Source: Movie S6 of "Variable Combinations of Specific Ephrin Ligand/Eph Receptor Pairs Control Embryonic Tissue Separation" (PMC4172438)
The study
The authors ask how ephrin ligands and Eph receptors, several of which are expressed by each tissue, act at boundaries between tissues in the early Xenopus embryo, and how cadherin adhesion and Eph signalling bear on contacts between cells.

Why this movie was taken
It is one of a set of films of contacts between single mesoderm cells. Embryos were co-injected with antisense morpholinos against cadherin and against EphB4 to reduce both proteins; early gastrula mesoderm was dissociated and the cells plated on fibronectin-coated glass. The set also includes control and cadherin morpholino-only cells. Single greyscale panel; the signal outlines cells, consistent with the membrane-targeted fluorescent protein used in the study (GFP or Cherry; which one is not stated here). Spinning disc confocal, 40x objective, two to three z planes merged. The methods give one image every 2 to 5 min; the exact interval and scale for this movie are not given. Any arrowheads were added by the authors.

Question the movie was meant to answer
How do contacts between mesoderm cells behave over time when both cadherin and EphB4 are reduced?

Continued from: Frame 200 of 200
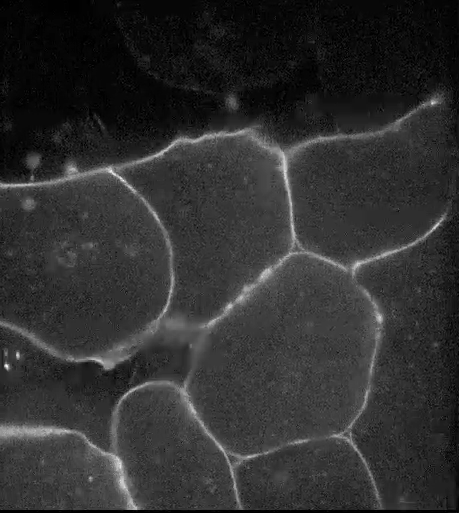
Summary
Mesoderm cells grip fibronectin through integrins. At contacts, cadherin adhesion lowers tension, while ephrin–Eph signalling, often through Rho and actomyosin, can pull membranes apart. In other work, repulsion within Xenopus mesoderm detaches cells only when cadherin is lowered (PMC5537356). This movie shows membranes only, with both cadherin and EphB4 reduced. Each image is held for five frames and the two arrowheaded ones are repeats (the second, at 156, shown ahead of its turn), leaving 35 distinct images: about 1–3 h at the stated 2–5 min interval.

At frame 16 the rounded cell has a patch contact and a tether. It meets the large cell by frame 36, extends that border through frames 46–71, and keeps it in all 31 distinct images to frame 200, about 1–2.5 h. Its rear contact broadens by frame 71, partly peels by 131, then lengthens again. The wider elongated cell probably divides at frames 60–61, and its daughters stay joined. Narrow or moving contacts are less durable: the rounded cell's first touch with the upper daughter reopens by 86, the lower cell's stalk recoils by 101, the narrower cell touches the large cell at 161 and loses it at 166, then peels from the lower cell by 186–200. By frame 200 most gaps within the group have closed, leaving near-straight borders and three-way junctions, although one space has reopened.

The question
Partly answered. With both proteins reduced, contacts remain dynamic, but many form, enlarge and persist. The rounded and large cells stay joined despite front retraction (121) and strong local contraction (131–151). Rear and underside borders grow overall (71, 159, 200). The film's opening caption says such cells fail to retract once in contact; that fits these broad borders, but not every contact. Losses are mostly at narrow attachments or moving margins (51, 86, 101, 166, 186–200).

In the companion cadherin-only film (Movie S5), one cell meets and parts from its upper neighbour at least twice, while some broad borders there also last; in the control film (Movie S4), a new contact forms and persists. The contrast fits weakened repulsion allowing residual adhesion to hold contacts, but crowding, fibronectin grip and division could contribute. Knockdown is not measured here, and each film is one small group, so a rescue needs contact lifetimes counted across many cells.

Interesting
First, rounded corners and gaps (71, 131) give way to near-straight borders and three-way junctions (200). This could mean that tension at contacts falls relative to the free cortex; in Xenopus cell doublets, contact geometry has been used to estimate that tension, which falls as cadherin rises (PMC5537356). The change is clear, the cause uncertain. Measuring contact angles across conditions, with laser cuts and myosin imaging, would separate tension from crowding.

Second, the large cell increasingly bulges into the rounded cell (131–200). The curvature suggests higher cortical tension and pressure in the large cell, with moderate confidence, since merged planes can hide tilted membranes and curved interfaces are common even between cells of one type (PMC5537356). Three-dimensional imaging and micropipette or indentation measurements would test this.

Third, the rounded cell pinches a finger-like lobe at its neck (131–136). The lobe shrinks, shows only as a strand at 151, is a small ring again at 161 and is gone at 166. This could be a constricted bleb that is resorbed, or a fragment that stays tethered and then drifts off; I have low confidence in either. Cytoplasmic dye bleaching across the neck would test continuity, and actin and myosin reporters, with Rho kinase inhibition, would test constriction.

